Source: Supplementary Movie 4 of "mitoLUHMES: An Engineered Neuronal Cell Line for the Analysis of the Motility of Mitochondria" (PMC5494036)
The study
The authors engineer LUHMES cells, a conditionally immortalised human embryonic mesencephalic line, differentiate them into post-mitotic neurons, and film their mitochondria by live fluorescence microscopy, with and without neurotoxins.

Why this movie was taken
It is part of the basic description of mitochondrial behaviour in neurites of the new line; no toxin is mentioned for this movie. GFP (green) fills the cell and outlines the neurite; mitochondrially targeted DsRed2 (red to orange here) labels mitochondria. It is a single panel showing a stretch of one neurite. Red arrows give direction: anterograde (towards the neurite extension) is up, retrograde (towards the cell soma) is down. The paper describes a ×60 objective and CCD camera for live imaging. The printed clock runs from about 1349 to 1531 s, about 3 min; the frame interval is not stated. Scale bar 5 µm.

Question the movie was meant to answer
How do individual mitochondria in a neurite behave over time, in their movement, their shape and any contact with one another?

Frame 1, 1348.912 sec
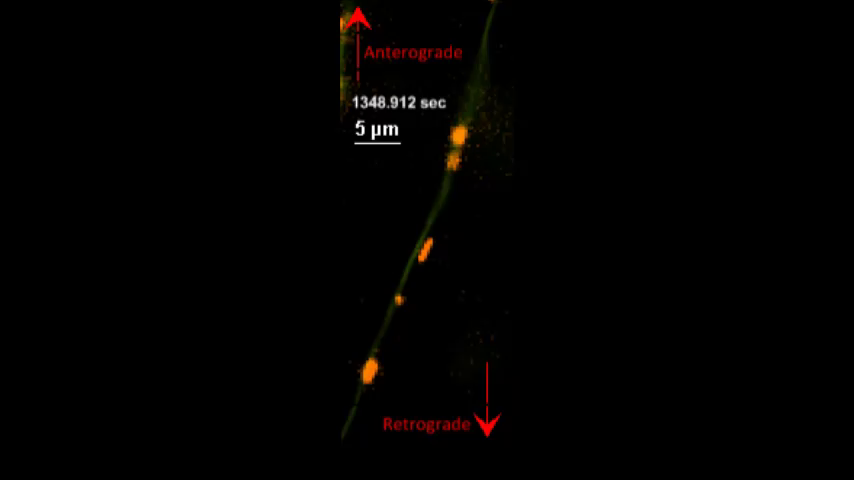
This neurite is the thin process of a human post-mitotic neuron, and it depends on mitochondria delivered along its length for local ATP and calcium buffering. In axons, where microtubules point plus-end out, kinesin-1, coupled through Miro and TRAK adaptors, carries mitochondria toward the tip, while dynein carries them back to the soma. Dendrites of vertebrate neurons have mixed microtubule polarity (PMC12718633), so direction names the motor only if this neurite is axon-like, which the movie does not show. Anchors such as syntaphilin hold many axonal mitochondria in place, and fusion (mitofusins, OPA1) and Drp1-driven fission reshape them. None of these proteins is labelled here: GFP fills the cytoplasm, and matrix-targeted DsRed2 marks the organelles. With no toxin mentioned, the movie probes baseline behaviour: which mitochondria travel, which stay, and whether meetings change their shape or end in fusion.

At this moment the neurite holds a sparse, discontinuous population, with about five separate mitochondria in roughly 50 µm of neurite. Toward the soma sits a stout one; beyond it come a small punctate one and a slender rod nearly 3 µm long, lying along the neurite. Farther toward the tip, two lie close together, just before the GFP-filled process broadens and dims, perhaps as it flattens. They could be docked neighbours, a dividing mitochondrion or a chance meeting; a single frame cannot distinguish these, nor reveal which organelles are moving.

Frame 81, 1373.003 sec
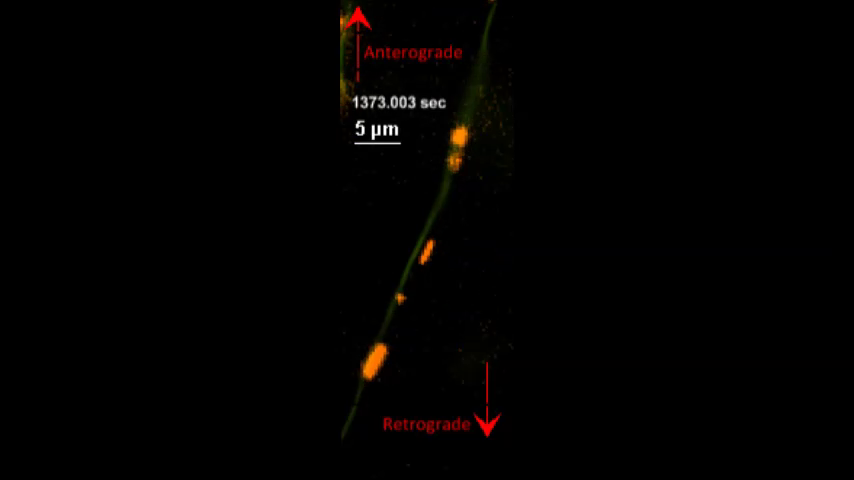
A travelling mitochondrion has come up from the soma and met the stout, stationary one. It entered from the soma side at about 1358 s and moved toward the tip at roughly 1 µm/s on average, in bursts, a motor-driven pace that fits kinesin on microtubules. By about 1365 s it touched the resident mitochondrion, and by 1369 s the two overlapped as one compact body, so the traveller slowed on arrival. Now the combined signal has lengthened from about 3 to just over 4 µm, mainly by extending toward the tip, and its rear has also moved about 0.5 µm tipward, past where the resident's rear lay.

The simplest reading is that the traveller is sliding past the resident and beginning to emerge beyond it, perhaps drawing the resident slightly along. Fusion, or a brief "kiss-and-run" exchange of contents as described in other cells, could also produce this shape. Both carry the same DsRed2, and its signal is saturated here, so overlap cannot show that membranes joined; later separation would argue against lasting fusion.

The slender rod is not fixed either. It shifted up to 1 µm tipward between about 1349 and 1353 s, then hopped 1 µm back between 1369.4 and 1370.3 s with nothing touching it, as a brief motor step or a slipping tether would do. The punctate mitochondrion and the distal pair stay put, so these moves belong to individual organelles, not to the whole neurite.

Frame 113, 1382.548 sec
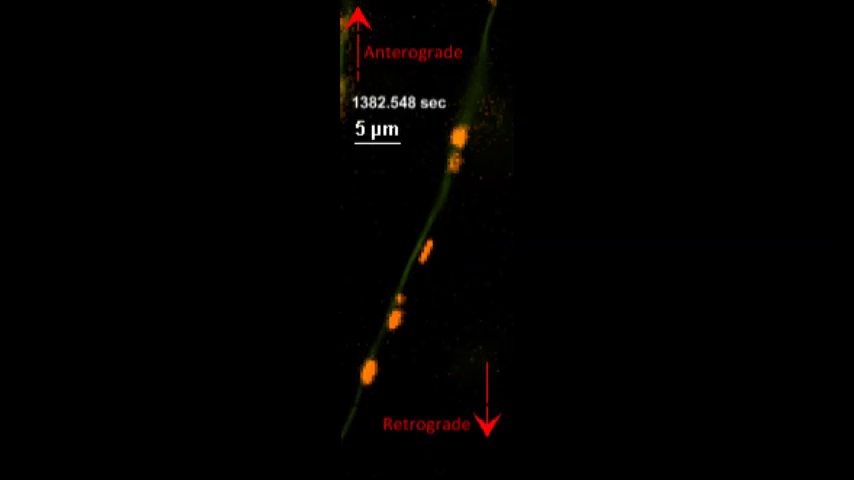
The paired mitochondria have parted, which argues against lasting fusion. The leading one resumed motor-driven anterograde travel: a waist appeared by 1376.6 s, only a narrow neck or contact remained by 1377.4 s, and a clear gap had opened by 1379.1 s. It advanced unevenly, with one step faster than 1 µm/s just after separating, then slowed to about 0.2 µm/s beside the punctate mitochondrion. In zebrafish axons, a nearby stationary mitochondrion makes a moving one more likely to pause (PMC6579510), so crowding is plausible, as is a brief loss of motor engagement.

Passing or transient contact is the simplest explanation. Kiss-and-run fusion, or fusion followed by fission, remains possible because the shared DsRed2 cannot reveal matrix exchange. Nor can it prove which organelle left: the traveller may have passed through, or the resident may have departed in its place.

The mitochondrion left behind first sat about 1 µm tipward of the resident's original place. It then slipped about 1.2 µm toward the soma between 1380.8 and 1382.5 s, which brought it back to that place. The resident may therefore have been drawn along during contact and then recoiled on a tether, though a short dynein-driven step would look the same. The soma-side member of the distal pair has lengthened slightly toward the soma; the rod, puncta and outermost mitochondrion stay put.

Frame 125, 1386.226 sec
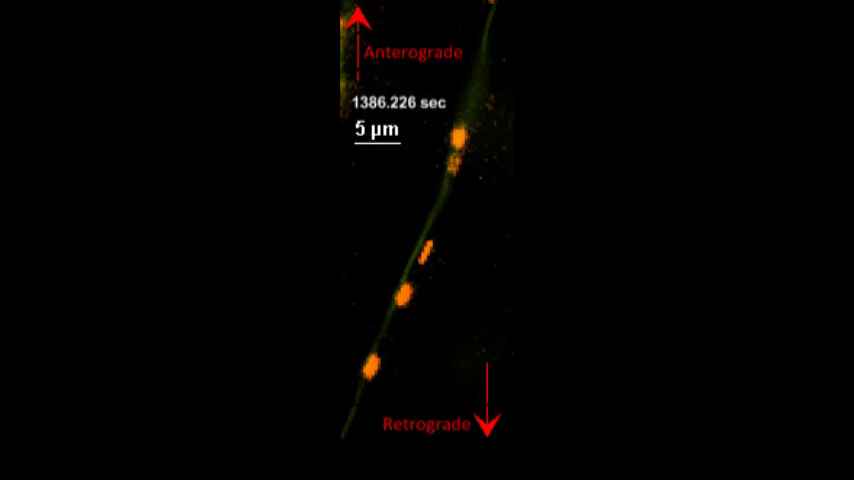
The leading mitochondrion has resumed anterograde transport and run onto its small punctate neighbour. The two signals joined into one elongated body about 3 µm long by 1383.5 s. It held there for about a second, then moved on at roughly 0.9 µm/s, within the kinesin range. The earlier slowing was therefore a pause, not capture.

As it advances, the body has shortened to about 2.7 µm, close to the traveller's own length. It still covers the spot where the puncta sat, so the puncta may simply be hidden beneath it. Fusion, or being carried along, would look the same. If the puncta reappears behind the traveller, that would favour passing.

The mitochondrion nearer the soma has crept about 0.6 µm back toward the tip. Its earlier retrograde slip therefore looks like back-and-forth motion, probably opposing motors or a compliant tether. The slender rod and distal pair still hold, with the rod now about 2.5 µm ahead of the traveller.

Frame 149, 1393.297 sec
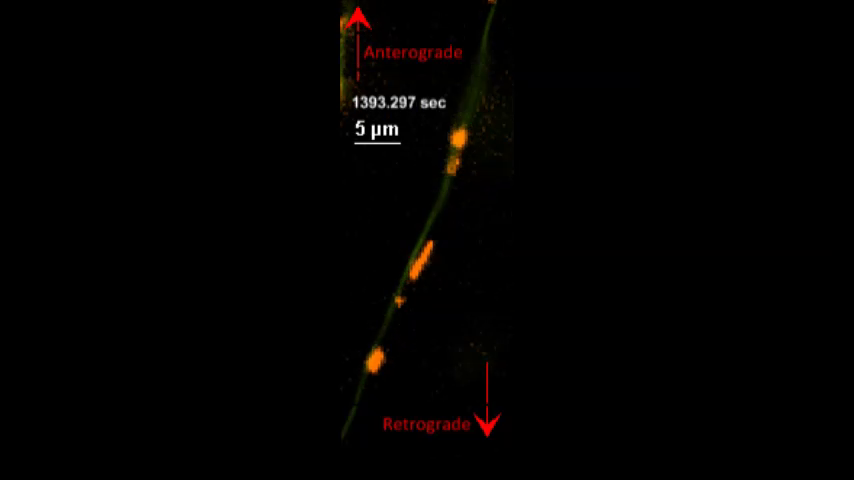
The traveller has left the small puncta behind and met the slender rod, so its journey runs as short anterograde bursts broken by pauses. It stalled over the puncta until about 1389.6 s, stretched toward the tip by 1390.6 s, and by 1391.5 s the puncta was emerging behind it. The traveller then ran at about 1 µm/s, again fitting kinesin.

The puncta's reappearance within the stretch the traveller had covered favours passing a tethered neighbour over lasting fusion or being carried along. Its DsRed signal is about as strong as before, which fits the same organelle, although a brief fusion followed by fission could look similar.

Traveller and rod now form one continuous body about 4.5 µm long, shorter than the two laid end to end. They probably overlap as the traveller slides alongside, though fusion is possible; whether the rod is later left in place is the next test.

The mitochondrion nearest the soma moved another 0.8 µm or so toward the tip at 0.2-0.3 µm/s, then stopped from about 1389.6 s, so it drifted and settled rather than making a sustained kinesin run. The distal pair holds.

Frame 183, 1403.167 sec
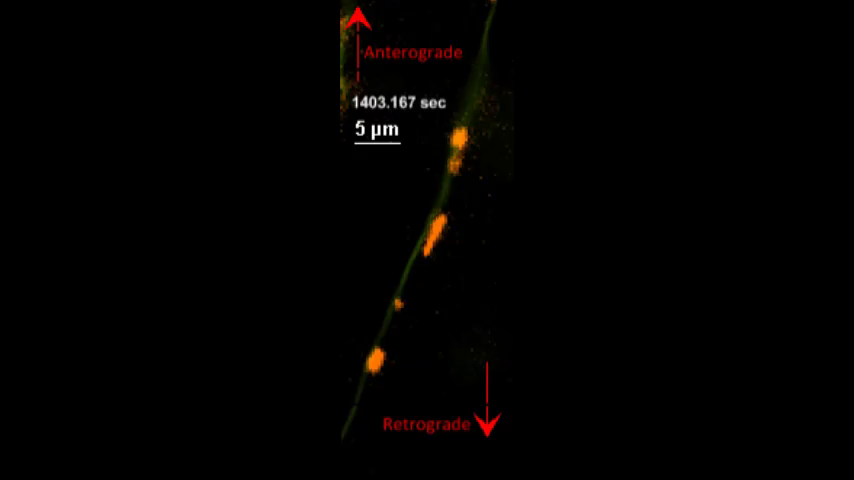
The traveller has drawn fully alongside the slender rod, pushed out beyond it, and the pair now appears to be moving together. The joint body shortened from about 4.5 to 3 µm by 1396.7 s as its soma-side end caught up while its leading end hardly moved, and it became thicker, as two overlapping organelles would. By 1400.3 s its leading end had reached nearly 2 µm farther toward the tip while its rear held almost still, which fits a traveller emerging past a rod that stays behind.

After about 1401.3 s the rear also advanced, by nearly 1 µm, and no rod was left at the original site. That weakens simple passing of an anchored neighbour. The rod may be dragged along, moving on its own motors, or fused with the traveller; shared DsRed2 cannot decide, so a later split remains the test.

As the rod began to move tipward, the puncta slipped about 0.3 µm toward the soma, between 1400.3 and 1402.2 s, and has stayed there. The timing could be chance or a small mechanical reaction along the neurite. The mitochondrion nearest the soma has stopped drifting, and the distal pair shows only slight jitter.

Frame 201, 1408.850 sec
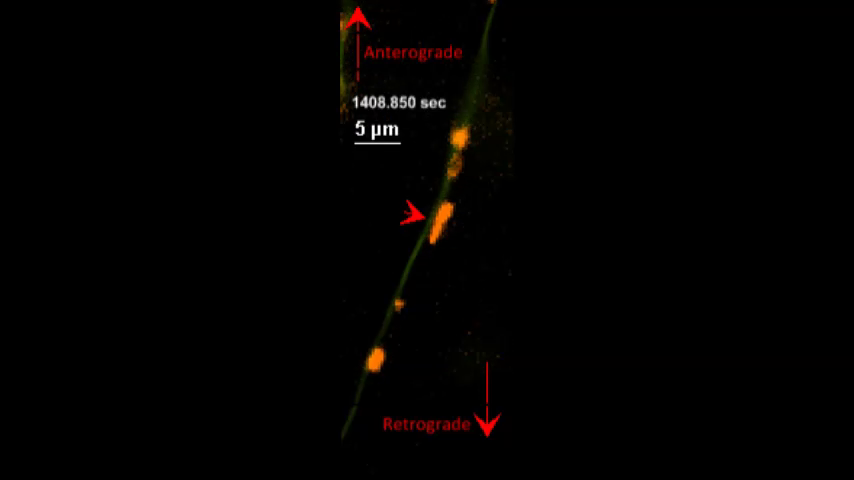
The traveller and the slender rod moved on as one unit, then stopped. Both ends of the joint body advanced about 1.5 µm toward the tip, and its length stayed near 5 µm. Most of that came in the first second, at roughly 0.7-1 µm/s, which fits a short kinesin-driven run; it then slowed and was still from about 1407 s.

Such coordinated movement supports a mechanical link, either fusion or tight docking with one organelle pulling the other. The length is slightly less than the two laid end to end, so either reading still fits. The authors now mark this body with an arrowhead, but that alone does not prove fusion.

The stop came more than 2 µm short of the distal pair, so collision with it is unlikely; motor release or a local tether is more plausible. The soma-side member of that pair looks dimmer and longer in the latest image, but it flickers too much to call a change. The puncta and the mitochondrion nearest the soma stayed in place.

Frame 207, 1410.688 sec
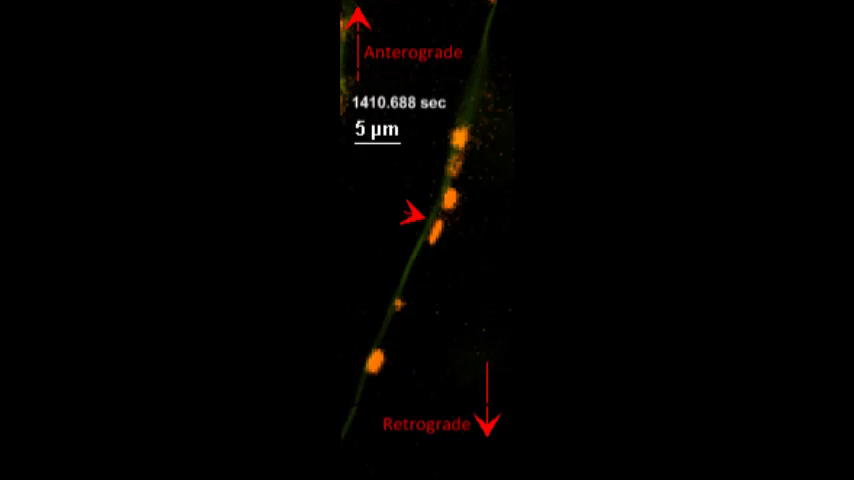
The traveller and the slender rod have come apart: the leading mitochondrion resumed anterograde transport while the rod stayed behind. By 1409.8 s a gap had opened between them, and it has since widened to just over 1 µm. The leader's front advanced at roughly 1 µm/s, within the kinesin range, then slowed to about 0.6 µm/s, while the rod's rear end held still. The authors' arrowhead points at this gap, so they probably mean to flag the separation.

The pieces look like the original partners, a stout body about 2.5 µm long and a slender rod nearly 3 µm long. That argues against lasting fusion and favours temporary docking, in which the rod was towed forward and then released, perhaps by a local tether. Transient fusion followed by fission could also return two such pieces, and the shared DsRed2 cannot exclude it. No drawn-out neck was caught, but the split fell between images about a second apart.

The leader is now just over 1 µm from the distal pair. The soma-side member of that pair has spread from about 1.7 to 2.3 µm, mainly toward the soma, before any contact. Its total DsRed is unchanged and its neighbour stays sharp, so it is probably stretching or shifting rather than losing signal. The other mitochondria hold.

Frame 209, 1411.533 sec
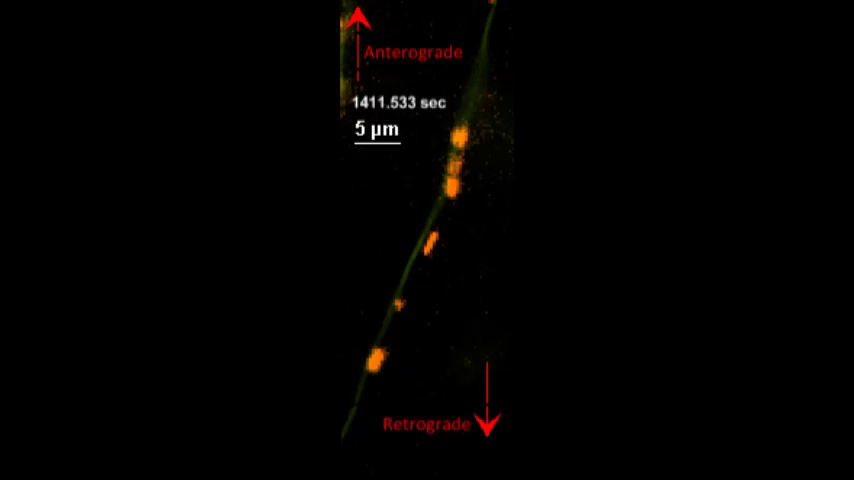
The former partners are now moving in opposite directions: the leading mitochondrion continues toward the tip while the slender rod jumps back toward the soma. In about 0.85 s the leader advanced roughly 1.2 µm, about 1.4 µm/s, which is fast but plausible for kinesin-driven transport. The rod retreated about 1.4 µm with its length little changed, opening the gap from about 1 to 4 µm.

The rod's retreat so soon after release could be dynein taking over, or elastic recoil of a tether stretched while it was towed. Recoil would be fast and brief, whereas dynein could carry it further; one interval cannot tell them apart. Either way, the rod is no longer simply left in place, and the sharp separation argues further against lasting fusion.

The leader now abuts the dim soma-side member of the distal pair, but contact alone does not show docking or fusion. The puncta and the mitochondrion nearest the soma hold.

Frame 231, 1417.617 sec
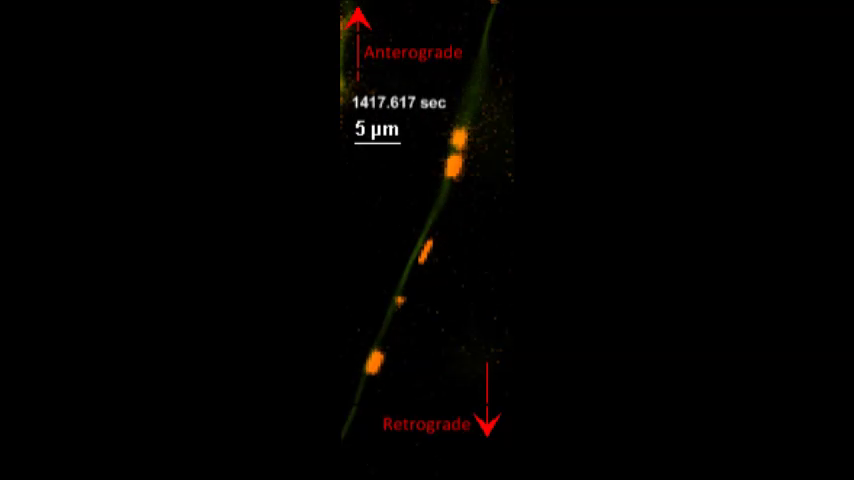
The leading mitochondrion has run onto the soma-side member of the distal pair and stopped. Its rear advanced about 2 µm at roughly 0.5-0.7 µm/s. By 1413.2 s the two signals formed one body about 3.5 µm long, which shortened to about 2.8 µm by 1415.1 s and has held since. That is much shorter than the two laid end to end, so they overlap heavily. Passing, docking or fusion all remain possible, and the bright shared DsRed2 cannot separate them. A narrow gap still divides this body from the outermost mitochondrion.

The slender rod slipped another 1 µm or so toward the soma by 1413.2 s, then stopped. Its total retreat, roughly 2.4 µm, nearly matches the distance it was towed forward. Such a brief return favours recoil of a stretched tether over a sustained dynein run, though a short dynein burst is not excluded.

The puncta, which had slipped somaward when the rod was towed, moved about 0.4 µm back toward the tip between 1415 and 1417.6 s, close to its usual site. The mitochondrion nearest the soma holds.

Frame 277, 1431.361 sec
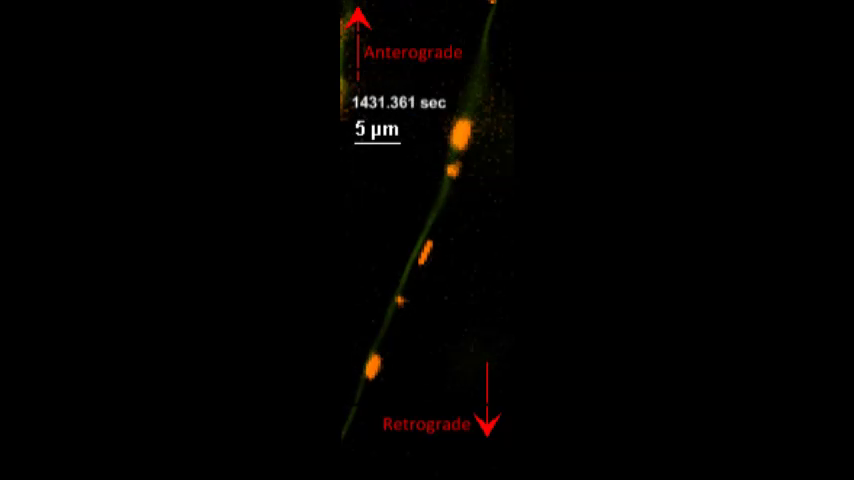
The leading mitochondrion has resumed anterograde transport, left the soma-side member of the distal pair behind, and run onto the outermost one. It stayed put until about 1422 s and closed the gap by 1424.5 s. By 1426.3 s all three formed one elongated body. The bright rear then advanced at roughly 0.6 µm/s, exposing a dimmer tail by 1428.9 s that is now a separate small mitochondrion more than 1 µm behind. Once free, it slipped about 0.8 µm toward the soma between 1430.5 and 1431.4 s, much as the rod and the mitochondrion nearest the soma slipped back after their own partings. This may again be elastic recoil, though a short dynein step is possible.

Its total DsRed is close to that of the soma-side member before contact, so passing or brief docking beside a tethered neighbour is again the simplest account. A fragment pinched off by fission, perhaps after transient fusion, is less likely but not excluded.

Leader and outermost mitochondrion now share one thick body about 3.5 µm long, whose front has moved nearly 1 µm tipward since 1428.9 s. The leader may be emerging beyond its neighbour, or both may be moving together; fusion is undecided.

The mitochondrion nearest the soma slipped about 0.8 µm retrogradely after 1426 s, while rod and puncta hold.

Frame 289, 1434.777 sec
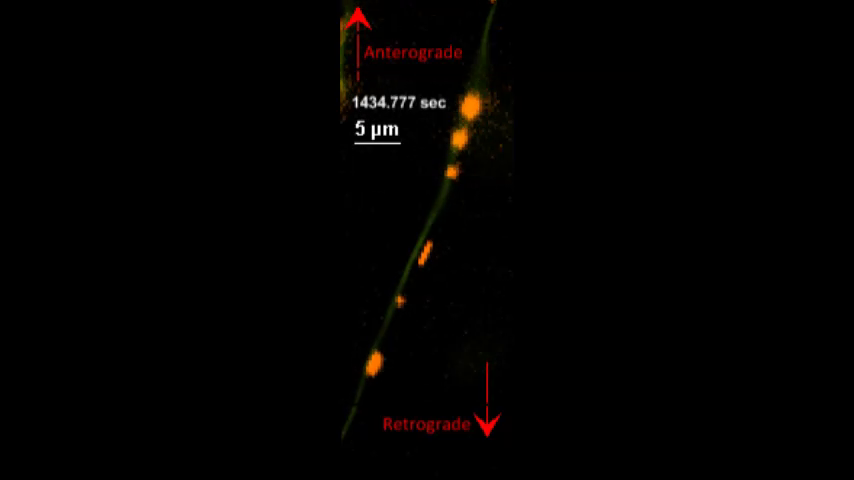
The leading mitochondrion has now separated from the outermost one and carries on toward the tip, so this meeting did not end in lasting fusion either. The joint body barely moved until about 1432.2 s, then its front advanced at roughly 1 µm/s, a kinesin-like pace, while its rear held still. A waist formed by 1433.0 s, only a narrow neck or contact remained by 1434.0 s, and the gap is now about 1 µm.

With the rear fixed, the leader was emerging beyond a neighbour rather than towing it, unlike with the rod. Passing or brief docking beside an anchored organelle is simplest. The neck would also suit fission after transient fusion, though blur between two closely spaced bright bodies could produce it. The shared DsRed2 cannot show whether the departing organelle is the original traveller.

No mitochondrion lies immediately ahead in the broadened neurite. The small dim one slipped about 0.6 µm farther toward the soma by 1432.2 s, then came back by about 0.4 µm and settled, like an overshoot on a compliant tether or a short bout of opposing motors. The rod and puncta hold, and the mitochondrion nearest the soma crept about 0.3 µm tipward.

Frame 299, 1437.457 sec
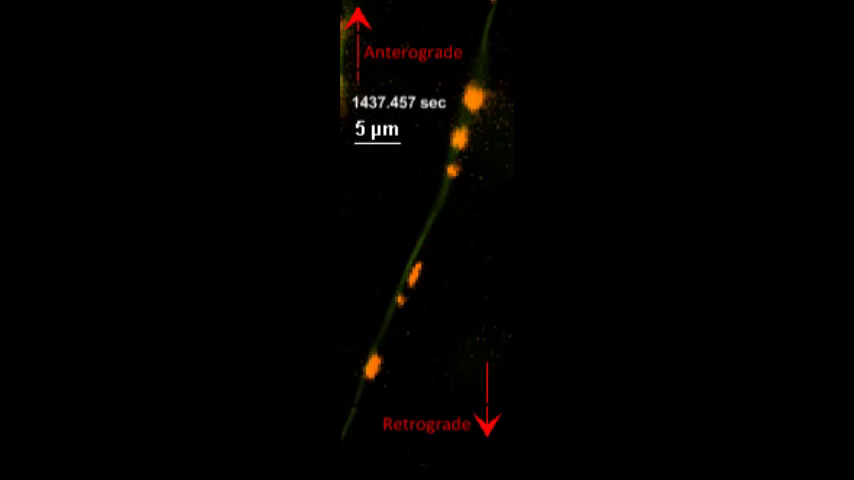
The slender rod has started a retrograde run of its own, most likely driven by dynein. After more than 20 s at rest it barely shifted until 1435.7 s, then accelerated toward the soma from roughly 0.9 to nearly 2 µm/s, fast but plausible for dynein. It has covered about 2.6 µm at nearly constant length and now lies only a little over 1 µm from the puncta, still moving fast in the latest image.

The rod had already returned to about its original site, so recoil from towing cannot easily explain this delayed, accelerating run. That weakens my earlier preference for recoil, since its first retreat may also have been a dynein burst. If a tether had held it, that hold has been released or overcome.

The leading mitochondrion advanced about 1 µm tipward at roughly 0.6 µm/s, then paused after 1436.6 s with no mitochondrion close ahead, so its pauses do not require a meeting. The organelles it left behind hold, and the mitochondrion nearest the soma slipped back about 0.3 µm, still oscillating.

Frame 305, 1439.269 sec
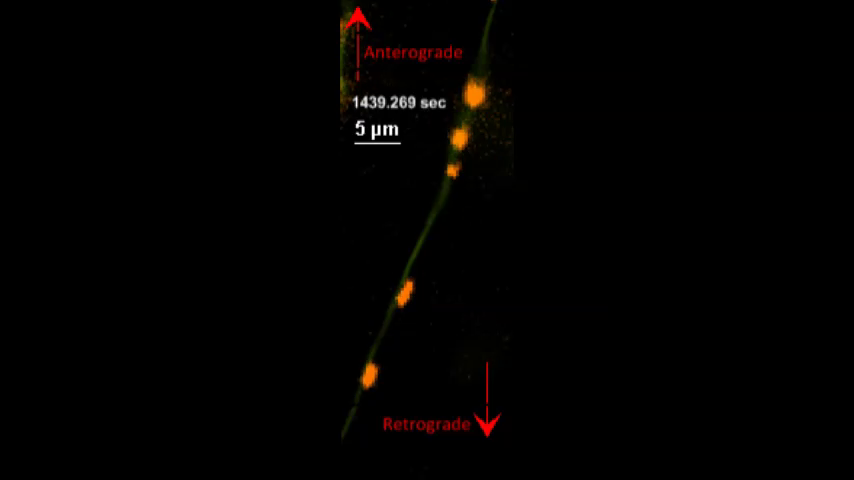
The slender rod's retrograde run has brought it onto the small puncta, where it slowed. By 1438.4 s the gap had closed and the two formed one body just under 4 µm long. The rod's tip-side end moved at about 1.7 µm/s up to then, and at about 0.8 µm/s afterwards, while the soma-side end stayed level with the puncta's site. The body has therefore shortened to roughly 3.2 µm, close to the rod alone. The rod has probably slid over or alongside the puncta, which now lies hidden in its signal. Docking or fusion would look alike, so the test is whether the puncta reappears or travels with the rod.

The mitochondrion nearest the soma slipped about 1 µm retrogradely, mostly in the first second, a larger step than its recent ones. Its timing alongside the rod's run could be coincidence or a shared pull along the neurite, but the still distal organelles argue against whole-neurite movement. The leader crept only about 0.3 µm tipward.

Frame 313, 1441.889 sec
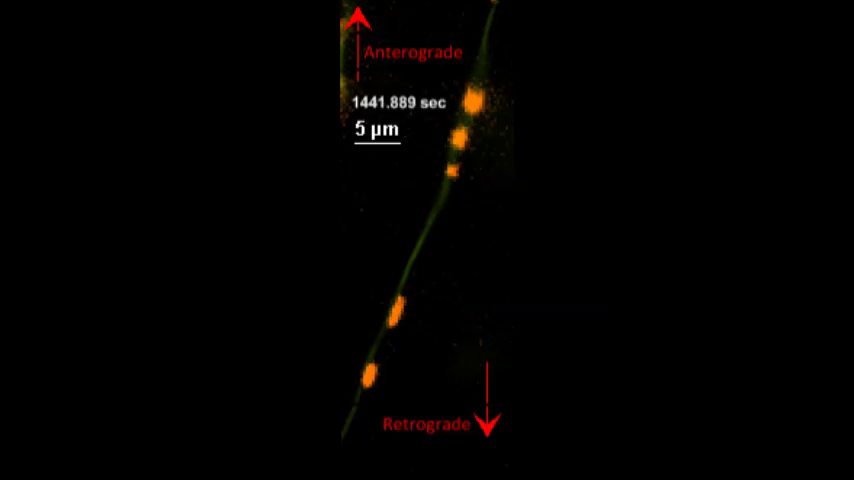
The slender rod keeps travelling toward the soma, and the puncta has neither reappeared behind it nor clearly gone with it. The joint body advanced about 0.6 µm in the first second. Its soma-side end then sped up to roughly 1.1 µm/s, within the dynein range, while its tip-side end moved at nearer 0.8 µm/s, so the body lengthened from about 3.2 to 3.7 µm. A rod emerging beyond a tethered puncta would do this, with the puncta still hidden under the trailing part, which covers its old site. Towing or fusion would also fit, but the puncta should be exposed soon if it stayed put. The soma-side mitochondrion now lies about 4 µm ahead.

The leading mitochondrion is paused rather than reversing. It lies about 0.7 µm back from the last image, but that image caught it at the far end of its wobble, and it is only about 0.3 µm from where it stopped at 1437 s. Small excursions like this suit a loosely held organelle or brief motor contacts. The mitochondrion nearest the soma and the two organelles behind the leader show no net movement.

